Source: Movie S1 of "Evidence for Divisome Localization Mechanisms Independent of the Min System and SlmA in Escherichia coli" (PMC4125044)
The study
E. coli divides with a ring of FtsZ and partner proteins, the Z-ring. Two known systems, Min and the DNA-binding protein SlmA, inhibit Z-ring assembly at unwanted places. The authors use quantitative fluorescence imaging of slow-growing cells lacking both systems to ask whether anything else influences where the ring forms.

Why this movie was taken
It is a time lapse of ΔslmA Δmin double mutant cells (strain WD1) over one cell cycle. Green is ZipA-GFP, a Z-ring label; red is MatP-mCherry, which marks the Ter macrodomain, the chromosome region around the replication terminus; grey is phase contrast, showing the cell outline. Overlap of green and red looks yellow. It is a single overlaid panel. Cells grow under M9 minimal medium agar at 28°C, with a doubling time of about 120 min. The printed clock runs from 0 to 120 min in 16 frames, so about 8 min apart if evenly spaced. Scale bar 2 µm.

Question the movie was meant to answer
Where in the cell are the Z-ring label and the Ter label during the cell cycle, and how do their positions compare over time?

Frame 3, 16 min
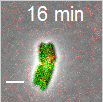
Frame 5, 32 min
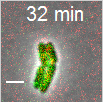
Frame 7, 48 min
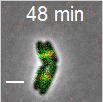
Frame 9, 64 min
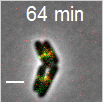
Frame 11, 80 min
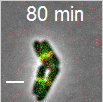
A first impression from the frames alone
Ter reaches midcell before ZipA collects there, with a lag of about one frame. At 40 min the left upper cell has a compact MatP focus with only a slight rise in ZipA, and the right upper cell has a MatP patch away from the new pole with no ZipA gathered. By 48 min ZipA lies beside MatP in both, and by 56-64 min it is at the cell edges around MatP. The order is what a chromosome-linked positive cue would give when both known inhibitors are absent. It is also compatible with a common clock, or with Ter and ring each finding midcell independently. The lower pair does not resolve the order, so the evidence rests on two cells and one interval.

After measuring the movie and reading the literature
Chromosome end gathers mid-cell before division ring
In bacteria lacking both known ring-positioning inhibitors, the chromosome's terminus region builds up at mid-cell faster than the division-ring marker in most of the four cells filmed, a lag the paper itself measured in more cells; this movie alone does not settle which label arrives first.

Bacteria normally use two inhibitors, Min and SlmA, to keep the division ring from assembling in the wrong place. This movie shows Escherichia coli lacking both. The first reader saw the chromosome terminus (Ter, marked by MatP) settle at mid-cell about one frame before the ring marker ZipA in the two upper cells, and thought it fitted a positive cue from the chromosome.

The test that the word 'before' needs came out against it. Asking when each label first becomes lastingly enriched at mid-cell, MatP leads in 1 of 4 cells, the two tie in 2, and ZipA leads in 1, the upper left cell on which the reader relied. What survives is a lag in build-up: ZipA reaches half its plateau later than MatP with a confidence interval excluding zero in 3 of 4 cells, by 7 min on average (2.9 to 11.5), less than one frame. The upper right cell at 40 min does look as described, MatP enriched and ZipA not, although the MatP patch is faint. The lower cells, set aside by the reader, carry three of the four early frames in which MatP is clearly ahead; ZipA is ahead in two early frames, both in the upper left cell, and 14 of 20 are undecided.

Brightness is rescaled in every frame and red is clipped more than green at 40 min, which sharpens MatP. Slow ring growth would also look like lateness. Movie S2 as supplied duplicates S1. In Movie S3, MatP strengthens before ZipA at 2 of 4 quarter sites.

Cause and mechanism are untested here. The causal case is the paper's: ring and Ter positions agree in 83 cells, even off-centre; removing MatP, ZapB or ZapA more than doubles the spread of ring positions about the nucleoid center; breaking the link separates ring and Ter. Limits are a near-zero wild-type lag and a mid-cell bias that remains in linkage mutants.

None of this is new. The source paper has a section titled with the result, cites this movie, and reports a lag of 0.12 ± 0.07 of the cycle in 19 cells, with mean curves from 15 and two more cells. Its Discussion calls Ter an 'anchor'; the authors' later review repeats it with the caution that another Ter-associated system may give the signal. The finding rediscovers the paper's result, from frames too few and noisy to show it alone.

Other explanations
1. Detection and growth bias: MatP is a compact focus, ZipA has a diffuse pool and grows gradually, so equal arrival can look like a lag. For: onset agrees within one frame in 4 of 4 cells and is reversed in UL; red is clipped more. Against: in UR at 40 min ZipA shows no enrichment and in LL MatP is ahead at 48 and 56 min after matched clipping. Probability as the whole lag in this movie 0.3; as a contributor 0.7.
2. Common clock, or each finding mid-cell independently. For: mid-cell bias persists in triple mutants, and zapA or zapB loss hardly changes cell length. Against: ring and Ter positions covary even off-centre and need the linkage. Probability as sole explanation of position 0.15; as setter of timing 0.5.
3. The ring anchors Ter. For: Ter is less well held without the linkage (sigma 98-110 v 71 nm); UL has ZipA enriched first. Against: paper's N=19 lags. Probability for initial order 0.08; compatible with later anchoring.
4. Noise. For: LR's CI spans zero, and 14 of 20 early cell-frames are undecided. Against: 3 of 4 lags exclude zero. Probability 0.1.

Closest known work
PMC4125044 (source, opened): same strain, labels, lag and conclusion with larger N. Left as new: nothing biological; only an independent check on four cells of the display movie, showing that first arrival is unresolved there.
PMC4396457 (2015 review by two source authors, opened by passages): same two-step idea, with the caution that the signal may not come directly from MatP, ZapA and ZapB.
PMC6538776 (opened by passages): calls the linkage a positive mechanism; studies MatP and lipids, no arrival timing in passages read.
PMC4388696 (opened by passages): superresolution of FtsZ-ZapA-ZapB-MatP layers, no arrival-order test in passages read.
PMC3400007 (MatP-divisome, 2012): could not be opened.

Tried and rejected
Claiming 'MatP first in 4 of 4 cells' from half-rise times: withdrawn after the onset test gave 1 of 4 MatP first, 2 tied, 1 ZipA first, and the bootstrap left LR's lag spanning zero. Movie S2 as replicate: identical file. Raw mid/flank ratios as sole evidence: black level and gain change per frame, so rank AUC with matched clipping was used. Pooled S3 kymograph: not resolved; per-cell split is suggestive only. Frames 1-3: not outlined or measured per cell. Listed image e034 is only an equation snippet.

